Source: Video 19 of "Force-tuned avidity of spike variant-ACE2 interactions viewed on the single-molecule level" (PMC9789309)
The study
The authors use high-speed atomic force microscopy (AFM), single-molecule force measurements and simulations to study how Spike trimers of the Wuhan-1 reference strain and of the Delta and Omicron (B.1.1.529) variants move and bind the receptor ACE2.

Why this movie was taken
It belongs to a set (Movies 14–19) of Delta and Omicron Spike trimers, used to measure displacement of the receptor-binding domains (RBDs). Its place at the end of the set suggests Omicron, but the caption does not say. Purified trimer, made in HEK cells, lies on mica in buffer; no cells are present, and no added ACE2 is mentioned for this set. There is no fluorescent marker: the image is AFM topography, brighter meaning higher. Left, the AFM image; right, apparently the same image with coloured tracks. The authors manually tracked RBDs, stalk and central domain; which colour marks which part here is not stated. Printed clock 0 to 31.764 s, 88 frames (about 0.37 s apart). Scale bar 20 nm.

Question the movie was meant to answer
How, how far and how fast do the parts of a single variant Spike trimer move relative to its centre?

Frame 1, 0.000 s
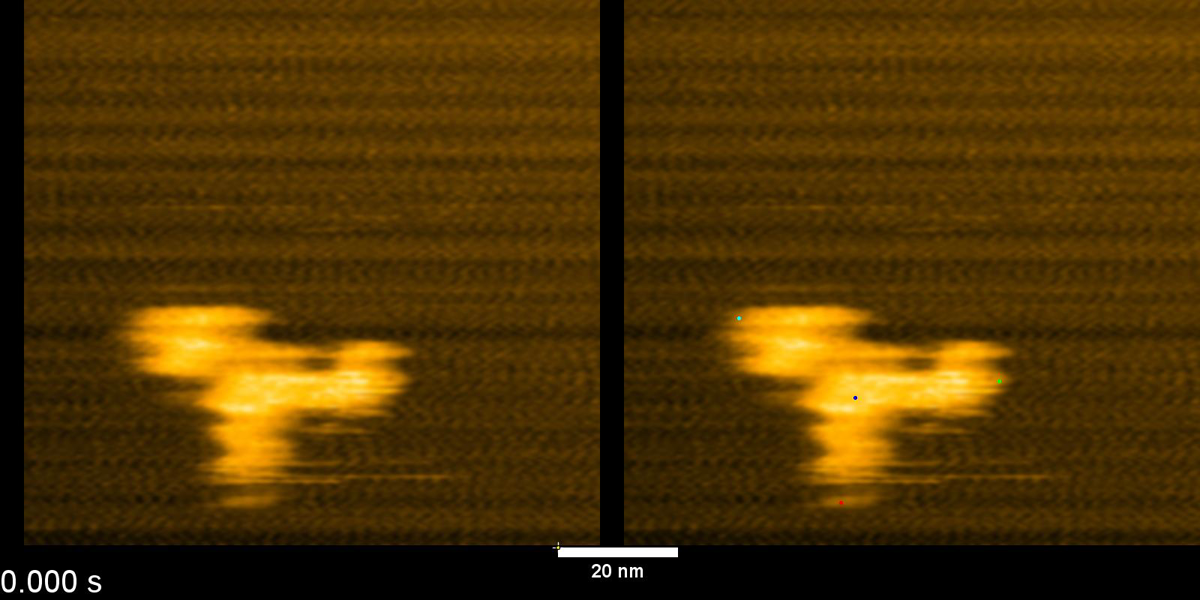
The object is a single SARS-CoV-2 Spike trimer, probably Omicron, adsorbed on mica in buffer. Spike is three S1/S2 protomers. The S2 subunits form the central core and stalk, while each S1 carries an RBD on a flexible hinge. In other structural work, each RBD switches between a "down" position packed on the trimer apex and an "up" position that exposes its ACE2-binding surface. How readily RBDs swing out should affect how easily the virus catches a receptor. With no cells and no reported ACE2, this movie probes the trimer's own mobility, driven by thermal motion but constrained by the mica and perhaps nudged by the tip.

The trimer starts splayed open: three lobes radiate from a tall centre, with tracked ends about 24, 24 and 18 nm from the central mark. Two lobes are broad, and the third is narrower and fades toward its end. All three are probably RBD-bearing S1 arms: comparable high-speed AFM work selects trimers with the stalk pointing up over the centre and the three RBDs on the mica, reaching on average about 15-21 nm, far beyond the roughly 5 nm of RBD-up cryo-EM structures (PMC13528683). The narrow lobe could still be a stalk lying flat, and tip broadening inflates every lobe. Short streaks beside it suggest a loosely held segment, though brief tip contact could also cause them.

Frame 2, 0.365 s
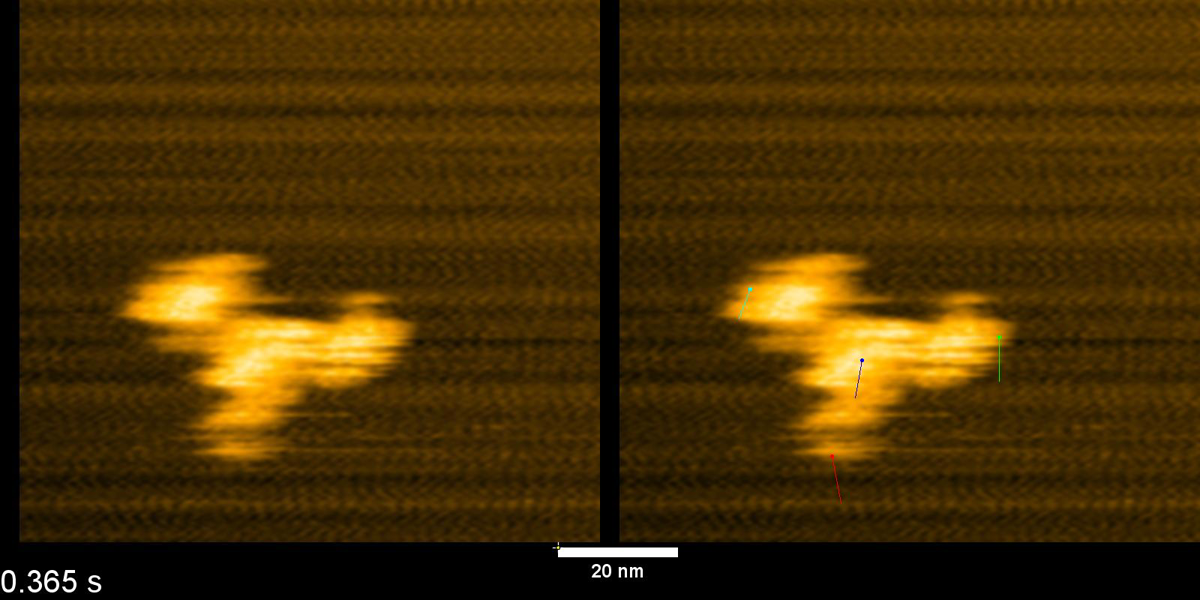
The trimer moves mostly as one body here, with only small internal rearrangement. The three tracked ends and the centre all shift the same way, by about 5 to 8 nm in 0.37 s, so most of this is sliding on the mica or stage drift rather than RBD motion. A single molecule with no fixed reference cannot separate these.

Measured against the centre, the two bulky lobes keep their reach, about 22 and 23 nm, changing position by under 2 nm, close to what manual marking can resolve. The narrow lobe changes more: it leans roughly 10° further toward the side of the more detached bulky lobe, its end shifting about 3 nm. That would suit a flexible segment bending thermally, though it does not settle whether it is the stalk. That bulky lobe now joins the core through a thinner, lower neck, possibly a hinge or linker that lies flatter or moves during the scan. The trimer stays splayed and intact.

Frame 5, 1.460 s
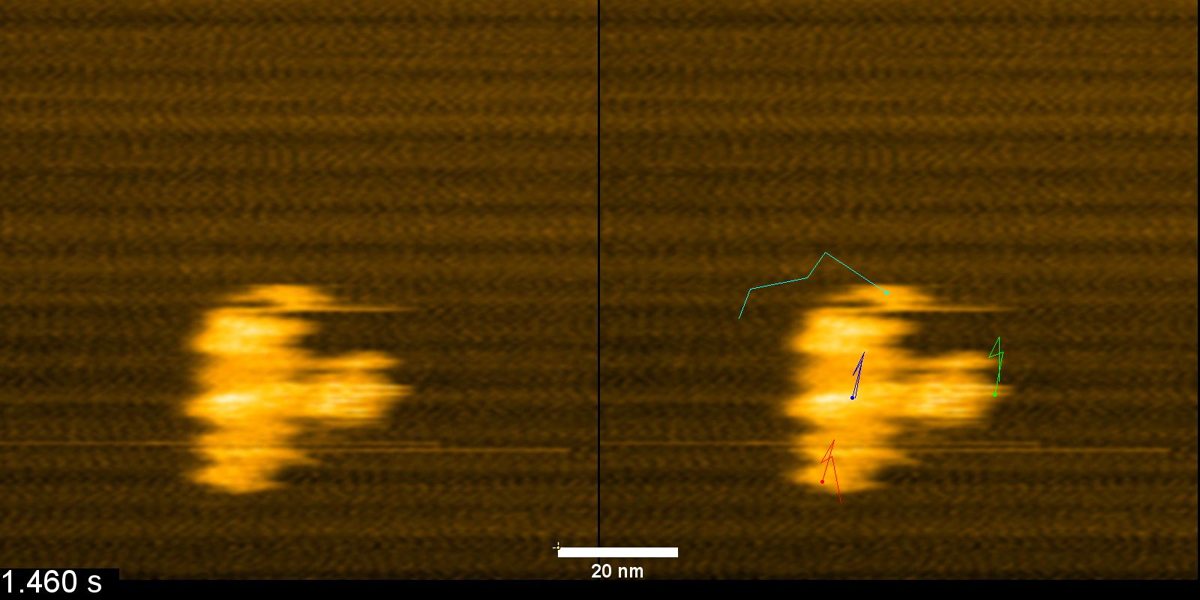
One bulky lobe now swings around the trimer's core while the other two nearly hold their places, the first large internal motion here. Relative to the centre, its tracked point turns about 75°, in two steps of roughly 35–40° with a pause between, and its reach shortens from about 22 to 18 nm. The true swing is probably smaller: the lobe's bulk turns nearer 35°, while the mark goes from its far end to its upper edge, then to a thin cap.

The other tracked ends shift only about 2–4 nm, so sliding cannot explain this. An RBD-bearing S1 region pivoting on its hinge would fit best: comparable AFM recordings show fast, arc-like RBD movements (PMC13528683). The motion runs largely along the fast-scan direction, so the tip may have helped push it. The thin neck is gone as the lobe folds against the core; a streak beside the cap suggests a loosely held piece.

The whole molecule also moves about 5 nm within the imaged field, by sliding or stage drift.

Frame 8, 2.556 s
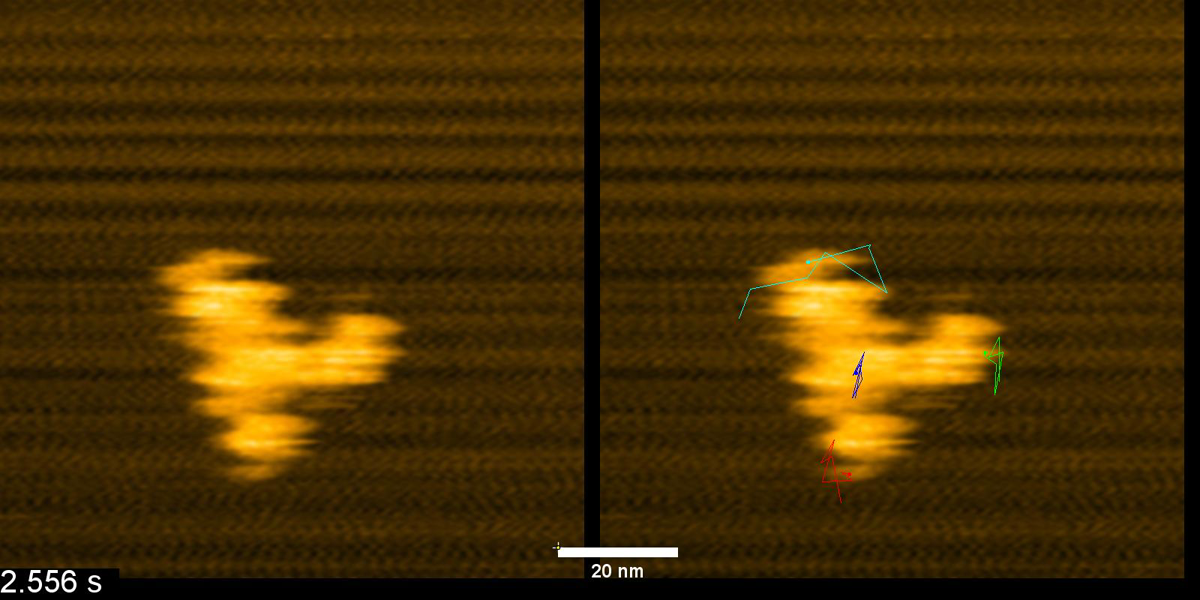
The trimer's mobile lobe reverses its swing, which suggests a flexible hinge exploring a range of positions rather than a one-way conformational change. It first stretches outward, its reach from the centre growing from about 18 to 22 nm, and then leans roughly where it stood. In the last 0.37 s it turns back about 30°, ending some 40° from its folded position and about 20 nm out. The lobe's bulk turns as well, so this is not just the mark jumping between features. Because it has now moved both ways, steady pushing by the tip looks less likely, although irregular tip contact could still help. Thermal motion of an RBD-bearing S1 region would fit.

The narrow lobe also swings, about 15–20° (roughly 5 nm), early on, then largely holds. A constriction now separates it from the core, as expected for a flexible linker in an S1 arm, although a stalk could also show one. The other bulky lobe shifts only about 3 nm relative to the centre, so mobility is uneven within this trimer. The molecule moves about 5 nm within the imaged field, by sliding or stage drift.

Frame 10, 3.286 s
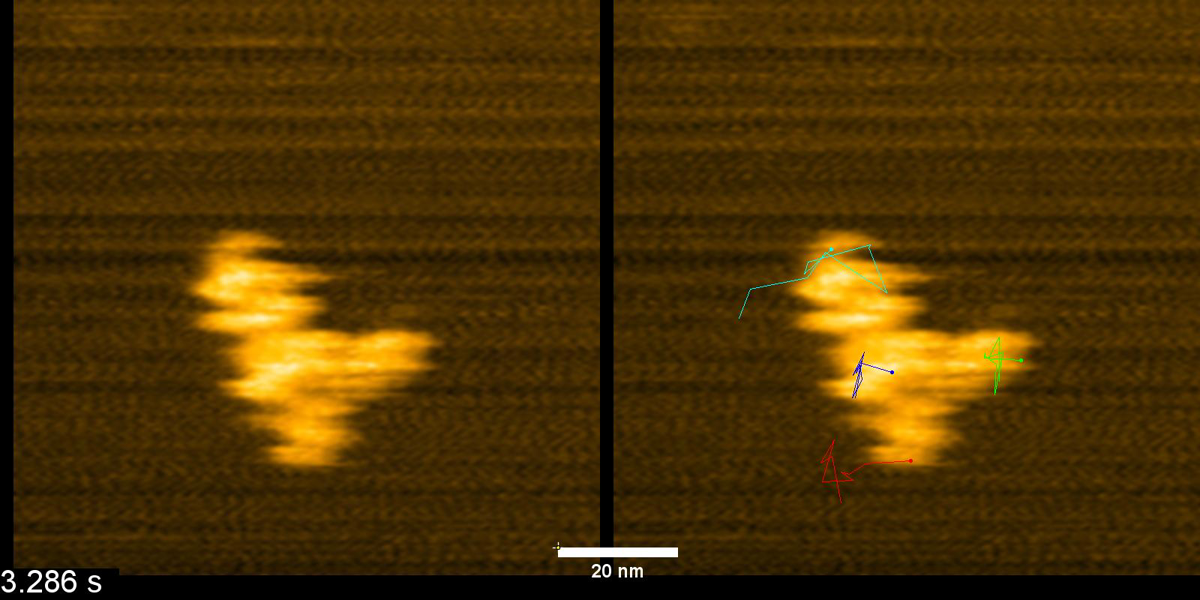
The trimer makes smaller internal motions here, mainly the mobile lobe extending again and the narrow lobe bending. The mobile lobe's mark first pulls in from about 20 to 17 nm, then reaches about 23 nm, almost in its previous direction. Its far edge also moves outward, so this is a stretch or unfolding, or perhaps a tilt seen in projection, more than another swing. An RBD-bearing S1 region moving thermally on its hinge would fit.

The narrow lobe leans about 15° toward the steadier bulky lobe, and its waist against the core fills in. Its reach drops by about 2 nm, partly because the faint terminal piece is no longer resolved. The steadier lobe wavers by up to about 3 nm relative to the centre but ends within 2 nm of where it began, near 22 nm out, so mobility remains uneven.

The whole trimer's apparent 6 nm shift is mostly image realignment, since the field border moves about 5 nm with it.

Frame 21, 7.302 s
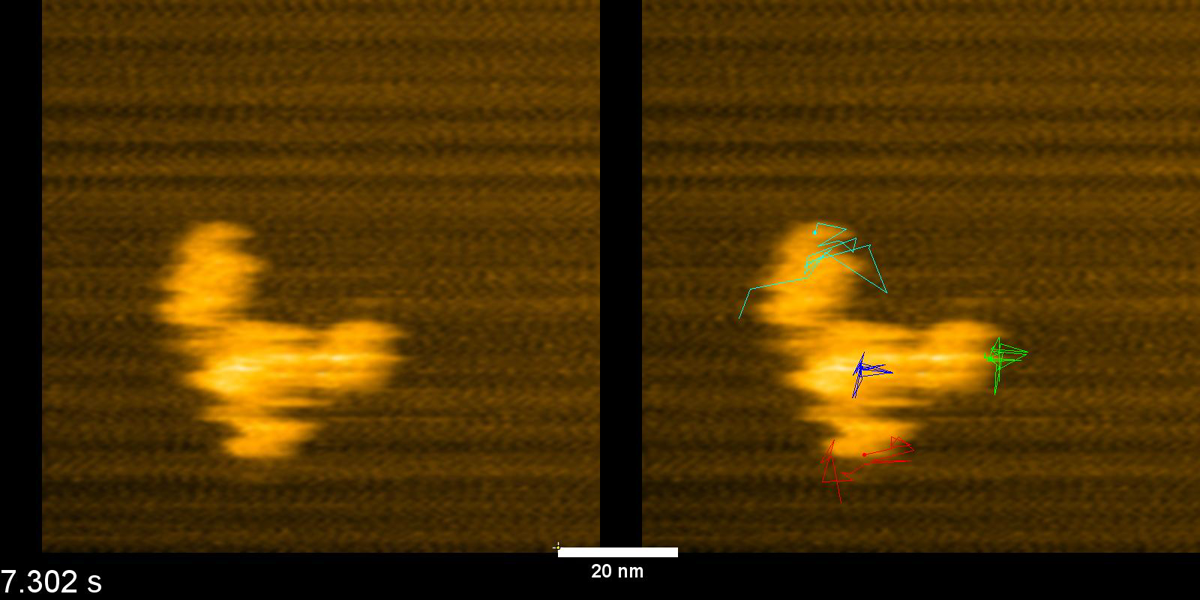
The trimer stays splayed and fluctuates around one arrangement, with no swing as large as the earlier one. The mobile lobe leans first, then stands more upright from the core: its mark ends about 24 nm from the centre, only some 8° from where it began. Its junction with the core is broad until about 5.1 s, then narrows into the kind of neck seen at the start. A neck that can form, fill in and re-form suits a flexible hinge carrying an RBD-bearing S1 region, though scan-line noise exaggerates it.

The steadier lobe is not rigid. A small projection appears at its end, lasting about a second on the side facing the mobile lobe, then gives way to a thin streak and disappears. This is probably a flexible part wobbling, although tip contact could draw the streak. Its mark still ends near 21 nm.

The narrow lobe's end breaks off and rejoins in the image, and its mark swings back about 10°. This suggests reversible bending, with no sign of permanent dissociation.

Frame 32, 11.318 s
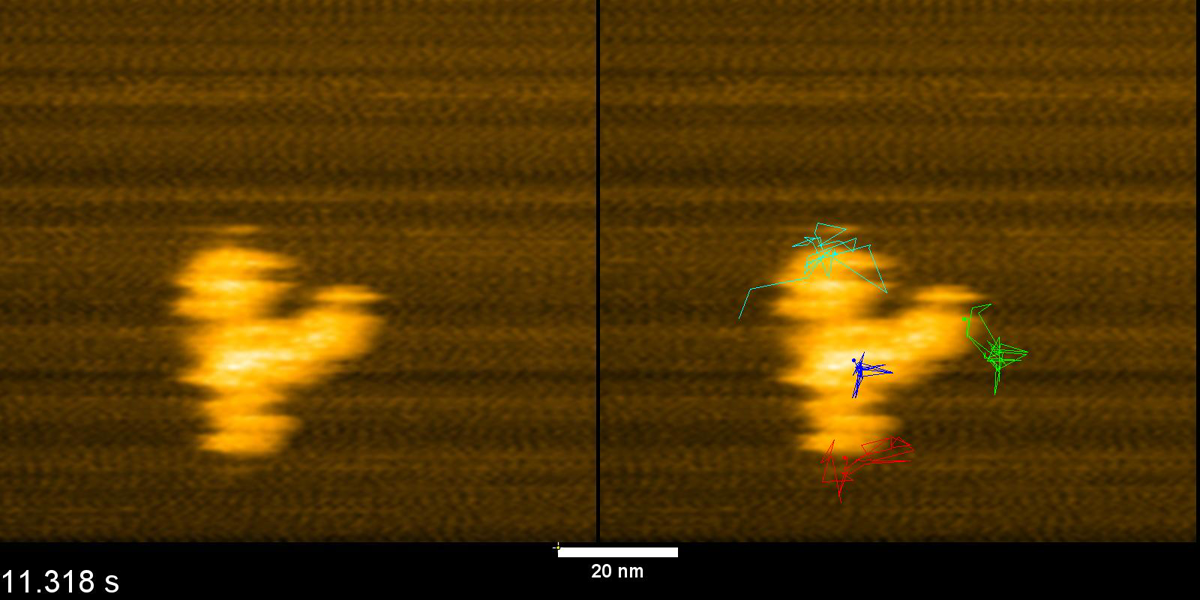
The lobe I called steadier now makes the main move: it pivots toward the mobile lobe, so that label no longer holds. It tilts for a single scan at about 8.0 s, lies flat again by 8.4 s, wavers, then leans over in one step by 9.5 s and stays there. Its mark turns roughly 20–25° at most around the centre, then eases back to finish about 15° from its start, with reach still near 20 nm. A hinge moving between favoured positions would explain this, probably an RBD-bearing S1 region, though mica contacts could help hold the new one.

The mobile lobe first leans away, then returns as a compact lobe closer to the core, its reach falling from about 24 to 18 nm. The two lobes draw nearer but stay separate, so direct contact is not shown.

The narrow lobe briefly breaks into streaks at 8.0 s and re-forms, pointing more directly away from the mobile lobe. This again suggests a flexible, possibly tip-disturbed segment. The trimer remains intact.

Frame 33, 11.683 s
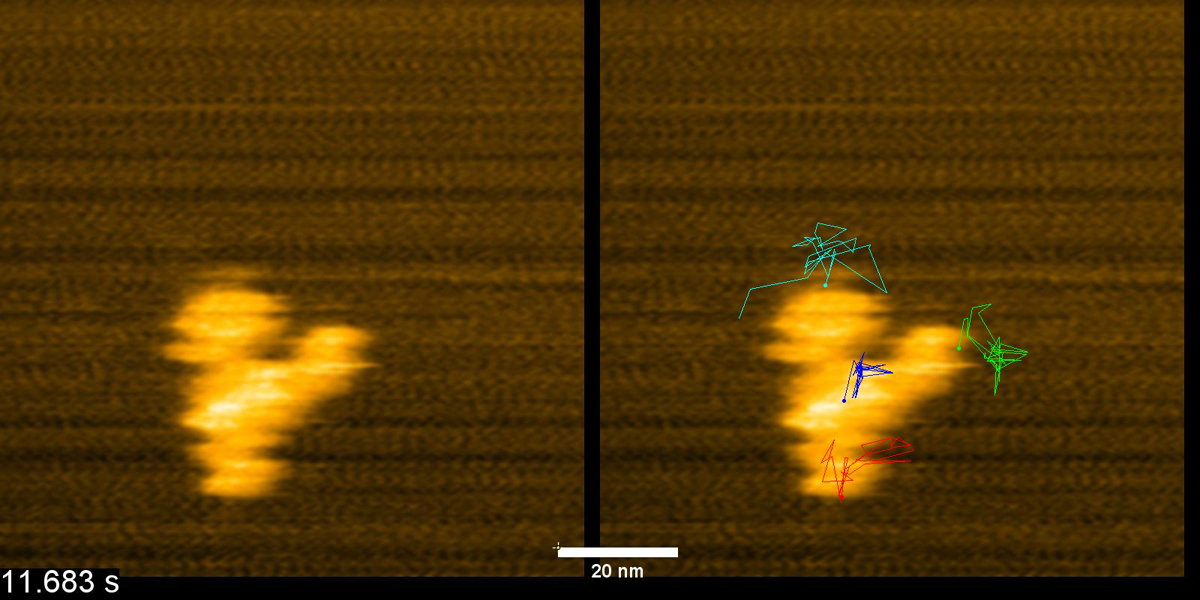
The trimer largely holds its new arrangement over this 0.37 s, which suggests that the pivoted lobe's lean toward the mobile lobe lasts beyond a single scan, now about 2 s in all. Its mark turns only about 5° further around the centre and stays near 21 nm out. Its end is now resolved as a rounded knob instead of a thin cap over a broad arm, probably because a flexible end was steadier while the tip crossed it. An S1 region resting in a favoured hinge position would fit, but attachment to the mica would also hold it there.

The mobile lobe remains compact, just under 20 nm from the centre, and a gap still separates it from the pivoted lobe. The narrow lobe still points away from the mobile lobe. The roughly 6 nm displacement of the whole molecule is mostly image realignment, since the field border moves with it; the remaining 1–2 nm shifts are within marking error.

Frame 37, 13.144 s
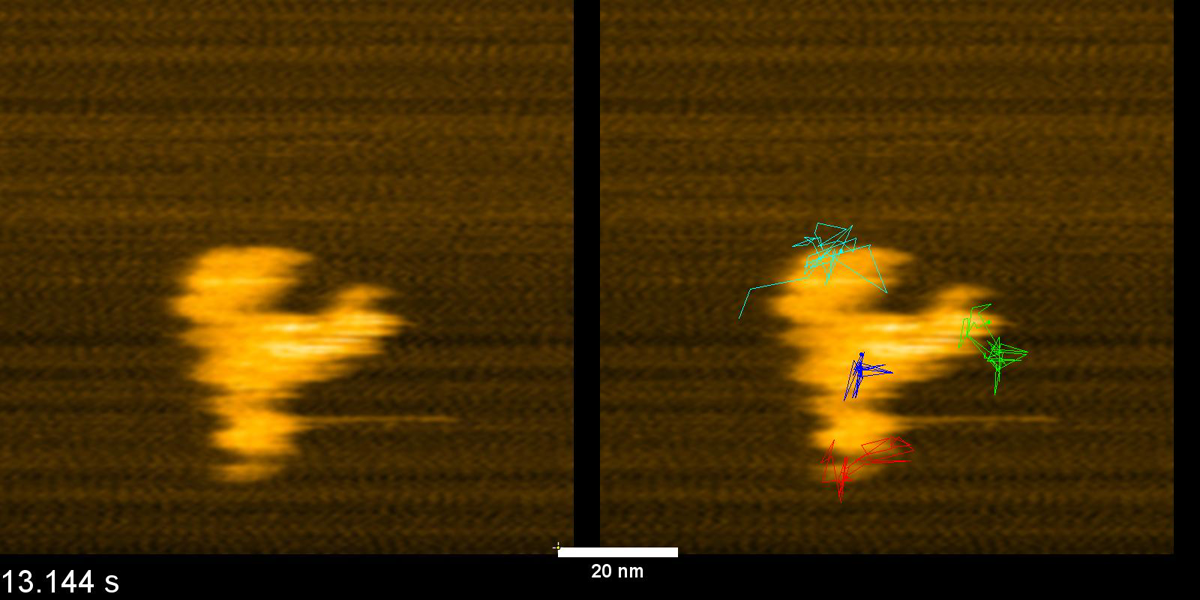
The trimer's mobile lobe makes a brief outward reach and then recoils, so its hinge seems to allow fast extension as well as swinging. By 12.05 s its ragged end stands well out from the core, with reach rising from about 19 to roughly 24 nm. One scan later it is shorter and broad again, and it stays so. Thermal stretching or tilting of an RBD-bearing S1 region would fit, but tip contact could exaggerate a single-scan extension.

The pivoted lobe keeps much of its lean but relaxes slightly: its upper knob shrinks while the arm beneath it lies flatter, turned back perhaps 5–10°. The highest ridge now runs into this arm rather than across the core, so the arm may also have tilted out of the plane. A gap to the mobile lobe persists.

The narrow lobe shows a varying waist and a fainter terminal piece, consistent with a flexible segment. Its long one-line streak along the fast-scan direction is probably tip disturbance, not a real 26 nm extension.

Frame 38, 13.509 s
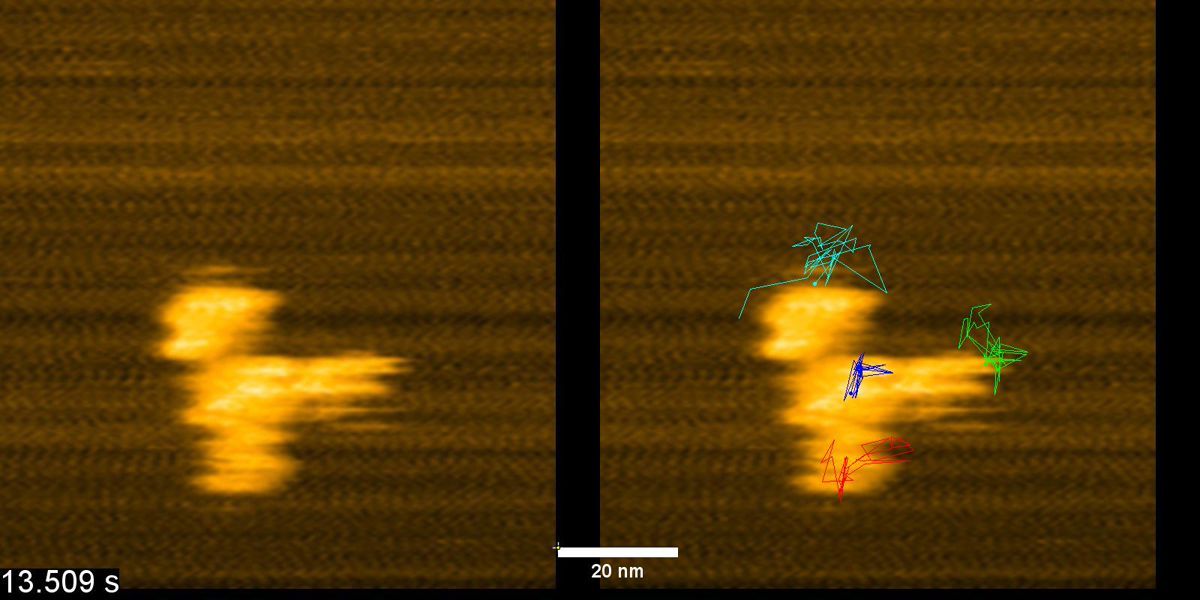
The pivoted lobe now gives up most of its lean and swings back away from the mobile lobe, so the leaned position, held with partial relaxation since about 9.5 s, was reversible. The knob that pointed toward the mobile lobe is gone, and the arm stands straight out from the core, its bulk turned back roughly 10° and reaching only about 1–2 nm further. An S1 region hopping between hinge positions would fit, as would release from a mica contact. Streaks on the side it swings toward suggest that its end is still moving as the tip crosses.

The mobile lobe barely changes its reach, but its junction with the core narrows again, adding to the evidence for a flexible neck. The break is sharp and lies on the same scan line as the arm's upper edge, so a mid-scan jump may exaggerate both changes.

The narrow lobe looks about 3–4 nm shorter and thicker, having lost its faint terminal piece from view, probably by bending or folding back. The trimer's overall shift is mostly image realignment.

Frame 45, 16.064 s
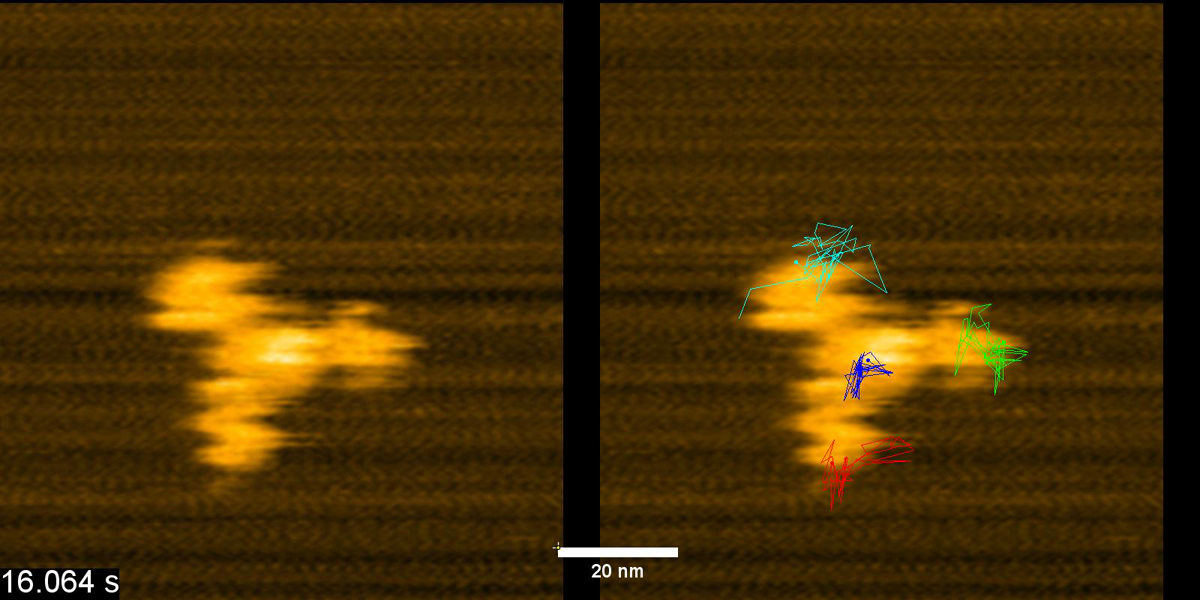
The trimer briefly compacts and then splays open again, suggesting that its S1 hinges allow reversible folding of whole lobes toward the core. The pivoted lobe first broadens and tilts slightly back toward the mobile lobe. By 14.6 s it has drawn in to a tapered stump, its bulk roughly 15 nm from the centre instead of about 23 nm, with only a thin spike reaching further.

The gap between the two bulky lobes fills in at this point, and they still look merged at 15.3 s. Direct contact is possible, but tip broadening or upward tilting could also hide the gap. The pivoted lobe is long again by 15.7 s, with a bent end, and finishes near 23 nm with a small projection facing the mobile lobe. The mobile lobe now leans about 15° away, which reopens the gap.

The narrow lobe frays at 15.0 s and breaks up at 15.3 s, just below a disturbance spanning the scan line, so tip trouble probably contributes. It re-forms thinner, and nothing visibly dissociates.

